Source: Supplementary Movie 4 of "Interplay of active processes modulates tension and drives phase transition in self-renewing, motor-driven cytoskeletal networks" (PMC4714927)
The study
The authors use computer simulations of networks of actin filaments, crosslinking proteins and myosin motors to ask how actin turnover, crosslinker binding and motor activity affect the network's internal stress and organisation. They also disturb actin turnover in live cultured cells.

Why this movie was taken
It is part of the live-cell experiments. MDA-MB-231 human breast cancer cells expressing LifeAct, a fluorescent marker of F-actin (shown in grey; brighter means more signal), were plated on glass and filmed immediately after adding 2.5 µM Cytochalasin D, which caps actin barbed ends and blocks polymerization and depolymerization there. Single panel, spinning disk confocal, 63x oil objective. Z-stacks (2.5 µm steps) were taken every 10 s; the movie plays at 100x real time, so its 102 frames should cover about 17 min. It is probably a maximum projection, but this is not stated. No clock or scale bar is printed; the stated pixel size is 0.179 µm, giving a field about 92 µm wide if not resized.

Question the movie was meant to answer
Does the distribution of F-actin in the cells change after the drug is added, and if so how, where and over what time?

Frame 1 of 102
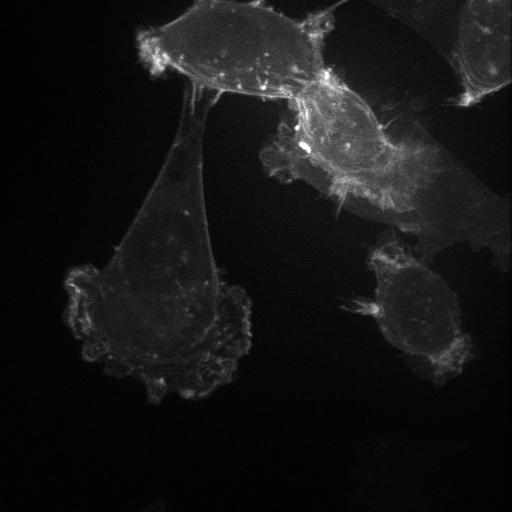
These breast cancer cells keep their shape with F-actin arranged in several forms: a thin contractile cortex under the membrane, bundles along the edges, and branched meshwork in ruffles and lamellipodia. In migrating cells generally, filaments grow at their barbed ends and are taken apart elsewhere, so subunits constantly recycle while myosin II pulls on the crosslinked network; turnover lets the network renew itself as fast as myosin tends to gather it. Cytochalasin D caps barbed ends, so the experiment asks what happens to F-actin when renewal is impaired but motors can probably still pull.

The cells still hold an organised, largely peripheral actin architecture, so this frame serves as a near-baseline, although the drug is already present. The wedge-shaped cell is polarised, with a broad, folded ruffling front, smooth actin-lined sides that suggest tension, and a narrow tail tethered by thin fibres to its neighbour. The small rounded cell carries ruffles at opposite ends and a tuft of spikes, probably filopodia or retraction fibres. The brightest cell has parallel bundles along its margins and a fringe of protrusions over a dimmer spread sheet. LifeAct also marks scattered puncta and a few intense spots; these could be endocytic or adhesive structures, or early drug-induced aggregates, and one frame cannot separate them.

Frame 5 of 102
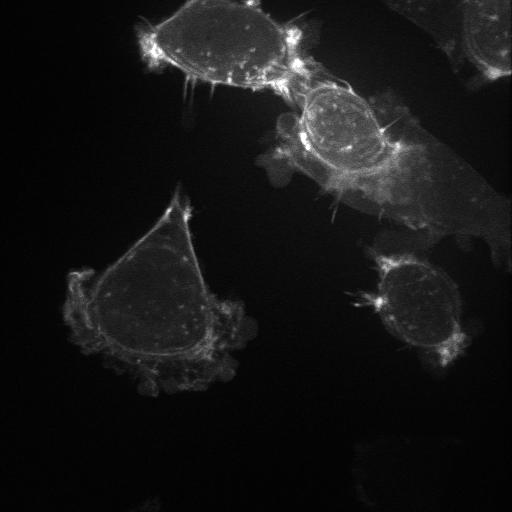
The cells are pulling inward within 40 s of the first frame, so tension persists, or even rises, while barbed-end growth is blocked. The wedge-shaped cell's tail thins, loses its hold on the neighbour and shortens by roughly 5-7 µm per 10 s (if the field is not resized), gathering F-actin into bright foci at its tip. The neighbour keeps short actin fibres where the tail was attached, and a dim scrap of the tail's membrane stays beside them. Elastic recoil probably contributes, but myosin contraction would better explain the F-actin accumulation.

Cell bodies also round up inside their spread margins. An actin-rich rim now outlines the wedge cell's body, and nested actin rings surround the brightest cell's smaller, rounder body as it draws away from the upper cell, leaving actin strands and clumps between them. The rings could be margin bundles closing up or cortex at different heights in a projected stack. Dim, smooth bulges replace parts of the ruffles, appearing before the tail lets go. These are probably blebs, where pressure pushes membrane off a weakened cortex. Without an untreated control, the drug's role remains inferred.

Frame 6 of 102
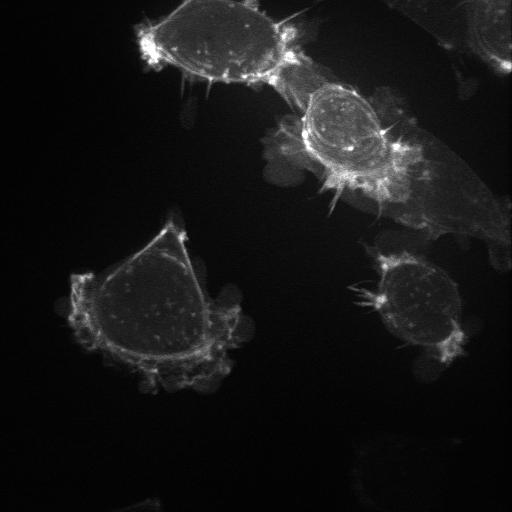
F-actin keeps condensing into compact foci and edge bundles while the cells pull inward. In the brightest cell, a bright stretch of the rim shortens into a spot and more foci stud its outline. Its hazy lower fringe sharpens into spikes, but the same spikes were already crisp 20 s earlier, so this is focus returning to the glass rather than new condensation. Between this cell and its upper neighbour, tangled actin gives way to a straighter bridge edged by fibres, which suggests that they remain attached under tension. Myosin gathering filaments that are poorly renewed would explain the foci, though folding of the retracting edge could also brighten them.

The wedge cell's tail is still retracting, but its bright foci move only about 3-4 µm, so the fast recoil is probably easing. The membrane it left behind swells into a dim sac beside the neighbour's fibres. Dim, smooth bulges grow or appear around several cells. Most lack an actin-rich rim, as expected of blebs that have not rebuilt a cortex.

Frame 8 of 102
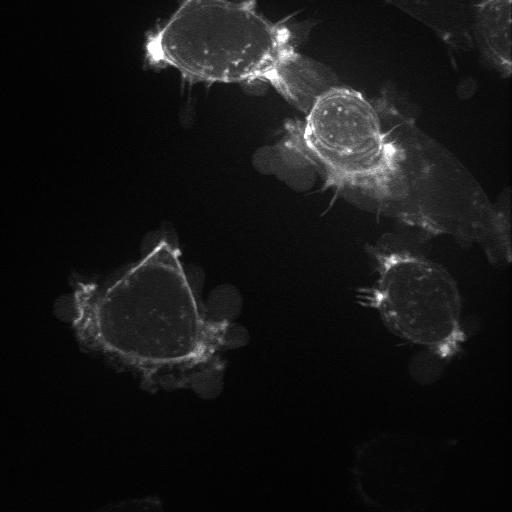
The cells are now gathering F-actin into a few dense masses at the poles of their bodies, while their thin protrusions lose organised actin and swell into blebs. In the upper cell, the ragged clump at the free end compacts into a solid mass as the body narrows, and large foci build beside the bridge to its neighbour. The brightest cell concentrates F-actin at one side of its base. Its spiky lower fringe dims only as focus lifts off the glass, so it gives no evidence of filament loss there. Myosin pulling on a poorly renewed network is the likely driver of the dense masses, though folding membrane could add signal.

The wedge cell's tip retreats only about 3 µm in 20 s, slower than before, yet its actin-lined sides stay straight, so they probably still bear tension. Its ruffles shrink into patches as neighbouring blebs enlarge and round up. Similar lobes swell beside the brightest cell, still without an actin-rich rim, so pressure is probably inflating membrane that has little cortex behind it.

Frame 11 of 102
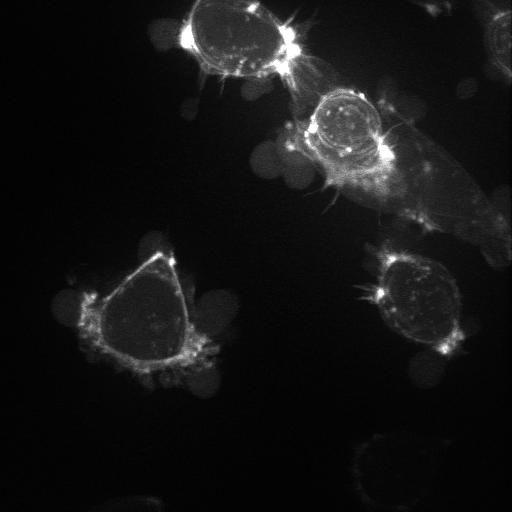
The upper cell is contracting asymmetrically, dragging its free end toward the pole that still holds its neighbour. Its free-end F-actin mass travels about 6 µm in 30 s (if the field is not resized), roughly 60% of it in one 10 s step, so an attachment probably failed suddenly. The mass survives as a compact unit, and the foci at the opposite pole coalesce. Myosin pulling on a crosslinked, poorly renewed network would explain this, with elastic recoil adding to the jump. A small dim bleb is already out at this pole just before the largest step and swells through and after it, so contraction may raise pressure there, but the bleb does not simply follow the release. The bridge loses much of its sheet but keeps fibres fanning from the foci, so it probably still bears load.

The wedge cell narrows as its tip retreats only about 2 µm and its ruffles compact, while the small rounded cell barely changes.

The brightest cell's lower fringe alternates between sharp spikes and blur as focus moves, so no change in its anchorage can be read from it here.

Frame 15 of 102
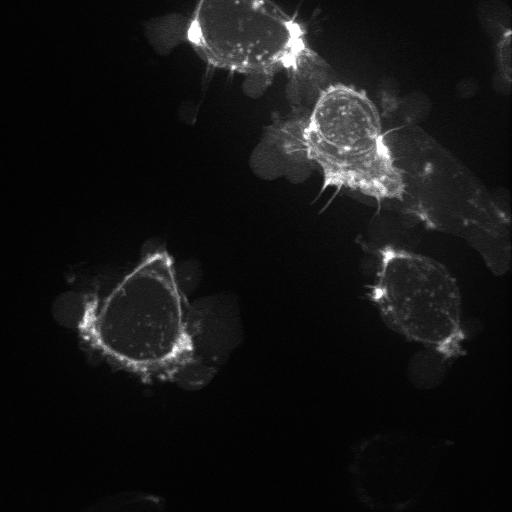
The wedge cell's body is rounding up inside its angular, actin-lined outline: its once straight side bows, and F-actin at the corner beside it condenses from ragged ruffles into a compact mass. The large bleb on this flank spreads within the first 10 s, a change that better focus exaggerates, then roughly holds its size, while another swells nearer the tip. The body probably pulls in on its remaining anchors as pressure pushes cytoplasm through weakly supported membrane. A smaller basal bleb gains streaky F-actin, which could be cortex returning despite the drug or actin dragged or overlapping from nearby ruffles.

The upper cell has stopped shortening. Its two poles and its interior shift together by about 1.5 µm, leaving thin retraction fibres behind, so the cell probably slides as a unit toward its anchored side. Bridge fibres fade as a dim lobe swells among them, so the bridge probably carries less load than it did. The small rounded cell's spikes draw back toward their bright root. The brightest cell's spikes keep their roots, implying persistent anchorage; its fringe varies with focus, so I infer no new actin reorganisation there.

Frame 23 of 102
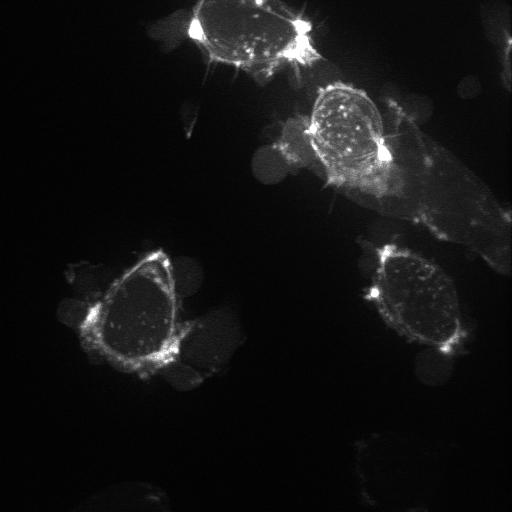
The brightest cell is still sorting its F-actin into two dense masses at opposite sides of its waist, and actin outside the cell body is collapsing. Over these 80 s its fine fibres reaching toward the adjacent blebs give way to a clump, while the blebs become rounder, and the opposite mass compacts beside the rim. The spiky fringe looks reduced here only because focus has lifted off the glass; it was still fully rooted 20 s earlier. Myosin contraction of a poorly renewed network probably drives the compaction. The small rounded cell's spike tuft has collapsed into one focus, and F-actin puncta multiply across the upper cell's body in both sharp and blurred frames.

The wedge cell narrows more slowly: its flank and corner mass move inward about 2 µm, and its basal ruffles thin. The large bleb barely changes, and its basal neighbour loses most of its streaks, weakening the case for a rebuilt cortex there. By contrast, a bleb under the upper cell shrinks and gains clumped actin, perhaps through local cortex reassembly or actin dragged into it. The upper cell's free-end pole holds while its bridge pole moves outward about 1 µm, so shortening has stalled.

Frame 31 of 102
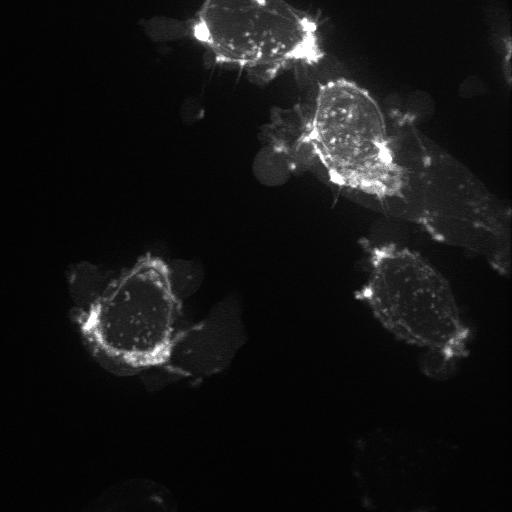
The cells have entered a slower phase, in which F-actin breaks into separate foci more than it travels. At the base of the round bleb beside the brightest cell, a streaky clump divides into compact spots, one persisting through focus changes; myosin probably pulls disconnected network fragments into aggregates. That cell's margin between its waist and lower corner also gains a thick bundle and a bright corner focus, brighter even than in earlier well-focused views. Its lower fringe and rooted spikes reappear whenever the base is in focus, so its anchorage persists.

The upper cell keeps its length while both poles and the interior shift about 1 µm together, away from its free end. A retraction fibre's stranded end lets go and recoils about 3 µm within 20 s, collapsing into a bright spot on the dim membrane sac left by the wedge cell's tail. The small rounded cell also slides about 1 µm toward its spike tuft, and the bleb under it shrinks, with a faint rim, perhaps through partial cortex recovery. The wedge cell's large bleb alternates between angular and rounded outlines with focus, so it is probably a swollen protrusion still adhering to the glass.

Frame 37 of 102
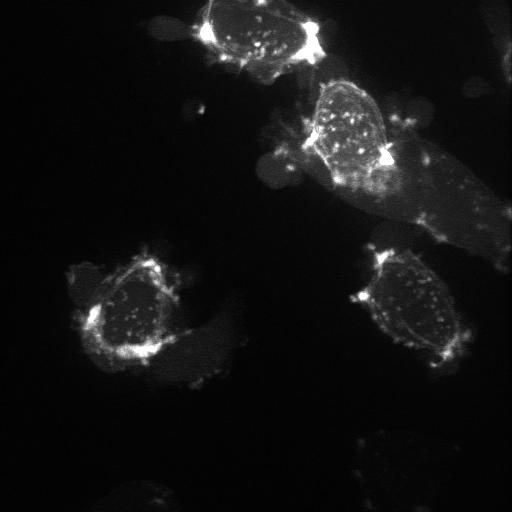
The wedge cell is consolidating its F-actin, turning the ruffled crescent at its base into a dense, smooth bar within about 30 s. The fibre running over the large bleb merges into this bar while a neighbouring fibre shortens to a stub, and a compact focus appears near the cell's tip. Myosin drawing crosslinked filaments into bundles could explain this, although focus drifts away from the base over the interval and may exaggerate the loss of fine structure. A short actin spur near the tip-side bleb now projects outward, and that bleb fades, leaving puncta; it may have retracted or gone out of focus.

The small rounded cell's lower bleb is no longer distinct, with a curved actin strand in its place, consistent with partial recovery of its cortex. The upper cell's two dense masses move the same way by about 0.5 µm as the bridge-side mass becomes smoother, so the cell shifts slightly as a unit and local compaction continues without shortening. The brightest cell's blurred fringe and sharper puncta probably reflect focus.

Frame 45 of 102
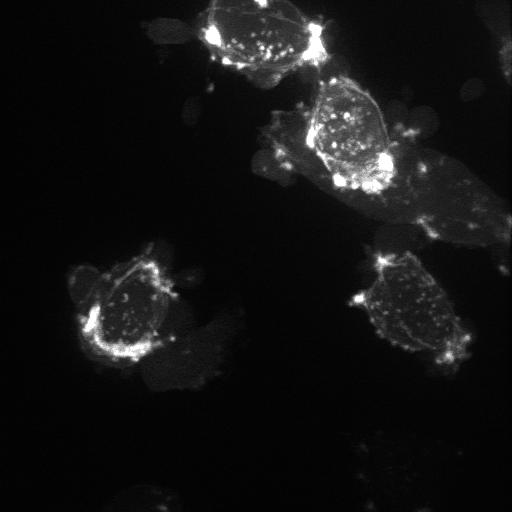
The brightest cell has gathered its basal fringe into a row of dense F-actin foci, so its loose network is still condensing about seven minutes into the movie. Focus returns toward the glass over this interval and exaggerates the brightening. But basal views used to show spikes, and this one shows rounded clumps joined by a hazy mesh, so the architecture has probably changed. The lower edge barely retreats, which suggests that myosin compacts the poorly renewed fringe locally while adhesions hold.

The wedge cell's basal bar now joins its flank mass in a nearly continuous crescent, and the fibre beside the large bleb shortens to a spot. This suggests that separate aggregates are still linked by crosslinked actin and can merge.

The upper cell shifts less than 1 µm as a unit, both poles moving alike, and a thin strand still spans the bridge. The actin spot on the stranded membrane sac is drawn about 3-4 µm toward this cell along a faint strand and leaves the sac behind, so a residual fibre probably still pulls. The small rounded cell's lower actin strand gives way to clustered foci, which weakens my suggestion of cortical recovery there.

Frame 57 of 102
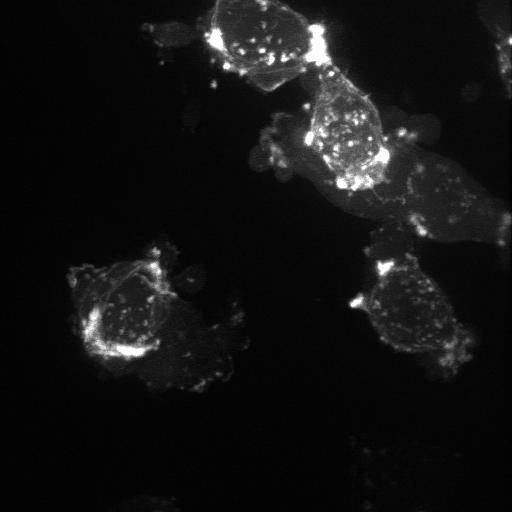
The cells are holding their anchors while their remaining F-actin condenses into fewer, denser masses, with little further contraction. Around the brightest cell, the basal foci pack together and a waist mass shifts only about 1-2 µm over two minutes. The bridge-side mass of the upper cell becomes nearly solid, and the spiky upper pole of the small rounded cell becomes compact. Myosin drawing in crosslinked actin that is poorly replaced remains the likely cause.

Focus probably drifts further toward the glass, because lobes on several cells turn from round to angular together and show actin spots or a rim at their edges. These lobes are therefore probably partly adherent protrusions rather than free blebs, and their rims do not prove new cortex assembly. The brightest cell's upper pole likewise tapers into the bridge, which is probably its attached base coming into view. Its fringe stays clumped in this lower plane, supporting real loss of most spikes. Beaded actin strands now show over the dim spread cell, perhaps disconnected network remnants.

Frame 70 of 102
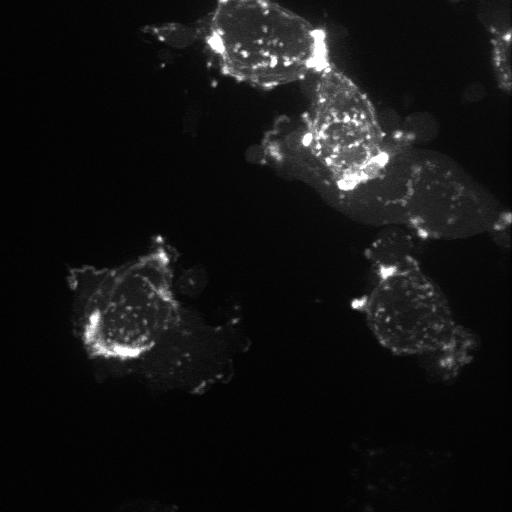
The brightest cell is fusing its F-actin aggregates: its row of basal foci joins the waist mass above them to form a nearly continuous, oblique bar. The opposite waist mass stays compact and almost still. Its internal puncta now trace a partial ring around a darker centre, which could be a real gathering of actin or a different level of the cell in focus. Slow myosin contraction of still-linked fragments would explain the fusion.

Other cells' outlines now change in different ways. The upper cell's angular lower lobe flattens gradually toward the body, and arced fibres and foci now line it. The wedge cell's tip instead extends outward about 2 µm, with an actin spot just beyond it moving alongside and the edge bundles lifting with it, while its basal crescent holds. Tension along a residual fibre or internal pressure could move the tip; the frames do not separate these. The dim spread cell bulges into a smoother outline, yet its beaded actin strands persist, so they are not rapidly disassembled. A small lobe beside the brightest cell fades from view, by retraction or loss of focus.

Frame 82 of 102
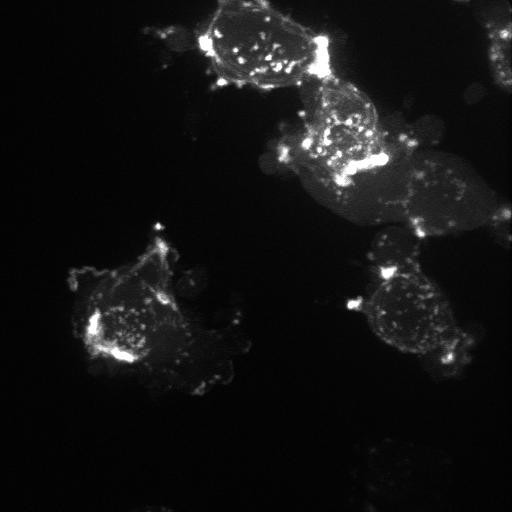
F-actin keeps condensing locally, but the cells now change shape in opposing ways as their remaining attachments share the load. On the dim sheet at the brightest cell's flank, a curled actin loop fades while the hazy patch beneath it compacts into one dense clump. The clump moves about 2 µm inward with its small bleb, as expected if contraction gathers poorly renewed actin and drags the membrane along. The brightest cell's basal bar becomes more solid, and its body rounds away from the bridge, leaving dim membrane there.

By contrast, the upper cell's free-end mass creeps about 2 µm outward, so the distance between its poles grows for the first time since its contraction stalled several minutes ago. The wedge cell's tip goes on extending, by about 1.5 µm, with the actin spot beyond it moving slightly farther, and actin strands straighten toward the tip. With barbed-end growth impaired, these movements probably reflect redistributed tension or internal pressure more than new protrusion, although a change in focus could contribute. The wedge cell's basal crescent shortens at its free end, yet its two masses stay linked about 7 µm apart, so linked aggregates do not always fuse.

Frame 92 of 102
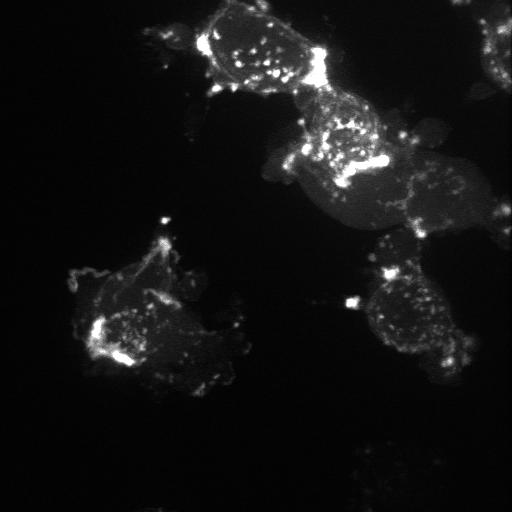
The cells are now redistributing F-actin aggregates they have already formed more than making new ones. At the brightest cell's flank, the clump stretches gradually into an oblique bar that reaches toward the waist mass and slides about 2 µm toward the cell's base. Its bleb moves the same way and broadens. This fits actin dragging the membrane, with pressure inflating what is poorly supported, though both could be carried by the sheet beneath. A dim lobe beside the bridge also becomes rounder, again with little F-actin at its edge.

The upper cell's bridge-side mass shifts about 2 µm toward its neighbour and widens into a wedge as the cell's lower margin bulges slightly. It probably deforms as a cohesive, crosslinked aggregate under load. The wedge cell's tip and the spot beyond it advance only about 1 µm, and its strands still converge on the tip, so some tension probably remains. Its two basal masses keep their spacing while the actin between them brightens, so they stay linked. The brightest cell's basal bar and the small rounded cell's foci barely change, suggesting near mechanical balance there.

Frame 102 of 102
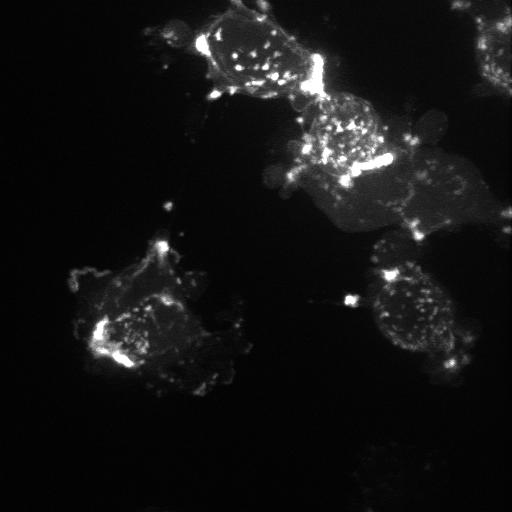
The cells end the movie still rearranging dense F-actin under uneven tension. The brightest cell rounds its upper pole, and a focus at the end of its basal bar becomes nearly separate, so fused aggregates can loosen again. Its flank clump slides about 1.5 µm toward the base and looks thinner and dimmer, while the small bleb below it becomes distinct. Much of the dimming comes in one 10 s step when focus shifts, so it is weak evidence for disassembly.

The wedge cell's short upper bundle becomes part of a curved rim around the body, as strands to the tip look less taut. The detached actin spot beyond the tip moves about 2.5 µm farther outward, mostly in the last minute, although the tip itself has stopped, perhaps pulled by a residual fibre. The small rounded cell withdraws its side about 1-2 µm from the focus that was its spike tuft, leaving it separate.

Over about 17 min, ruffles and fringe mostly gave way to compact masses, fastest in the first two minutes. The brightest 1% of the field now holds about 15% of the signal, against 9% at the start. This fits myosin contracting a poorly renewed network, though this movie shows neither myosin nor untreated cells.

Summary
Cells normally keep F-actin dispersed by recycling subunits while myosin pulls on the crosslinked network. Cytochalasin D caps barbed ends and impairs that renewal, so pulling should gather filaments.

- 0-100 s (frames 1-11): The cells changed fastest. The wedge cell's tail let go and its tip ended roughly 25-30 µm from its attachment if the field is not resized, cell bodies rounded, and ruffles condensed into foci. Dim lobes swelled with little F-actin at their edges.
- 100 s to about 5 min (to frame 31): The upper cell stopped shortening and then slid as a unit, the small rounded cell slid toward its spike tuft as the spikes collapsed, and F-actin continued to compact locally. Puncta multiplied across cell bodies.
- 5-11.5 min (to frame 70): Basal fringes and ruffles became clumps and bars, and some aggregates fused. In the last two minutes the wedge cell's tip began to extend again.
- 11.5-17 min (to frame 102): Most dense masses persisted but slid, stretched or partly separated. The upper cell lengthened by about 2 µm, and an actin spot kept moving outward beyond the wedge cell's tip.

Myosin contraction of a poorly renewed network fits this sequence, with elastic recoil probably contributing to the early jumps. Neither myosin activity nor turnover was imaged.

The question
Yes, F-actin distribution changes. The movie answers clearly that it happens, but only partly why. Frame 1 shows ruffles, edge bundles and a fringe. By frame 5 the cells are retracting and forming foci, and by frame 11 dense masses sit at cell poles, former ruffles and cell-cell contacts. Frames 31 and 70 show slower compaction into clumps and bars, and frame 102 shows that most large masses remain. The brightest 1% of the field holds about 9% of the signal at frame 1, 13% at frame 11 and 15% from frame 57, so about two thirds of the concentration comes within 100 s, with rearrangement continuing for 17 min. Mean signal falls only about 10%, so actin is mainly regathered rather than gained.

Focus drift makes fringe detail and single-frame puncta counts unreliable, although the rise in puncta persists in both sharp and blurred frames. The companion washout movie supports the drug's role: cells there begin full of dense foci, which disperse after Cytochalasin D is removed as ruffled edges return. Without vehicle-treated cells or a pre-drug period here, attribution still remains an inference.

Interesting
1. Lobes poor in F-actin often persist for minutes. In other cells, blebs commonly retract over 1-2 min as a rebuilt cortex contracts [PMC4632591], so the drug may block this recovery. Confidence is moderate, because some lobes appear to be adherent protrusions. A membrane marker with ezrin and myosin reporters, followed by drug washout, would test this.

2. Large masses form mainly at poles, former ruffles and cell contacts. Anchors or dense starting networks may determine where contraction collects actin. Confidence is moderate about location and low about mechanism. Micropatterned cells with paxillin and myosin markers, with and without blebbistatin, could separate these possibilities.

3. Compact F-actin spots end up outside the cell bodies. The small rounded cell's spike tuft condenses into a spot that looks separate by frame 102, another moves about 8 µm outward with and then beyond the wedge cell's tip, and a third forms on membrane stranded by its torn tail. They may be adhesion or membrane remnants still held by fibres. Confidence is high that they look separate and low about their nature. Membrane and adhesion labels, electron microscopy and photobleaching would show whether they are enclosed, still tethered or exchanging actin.

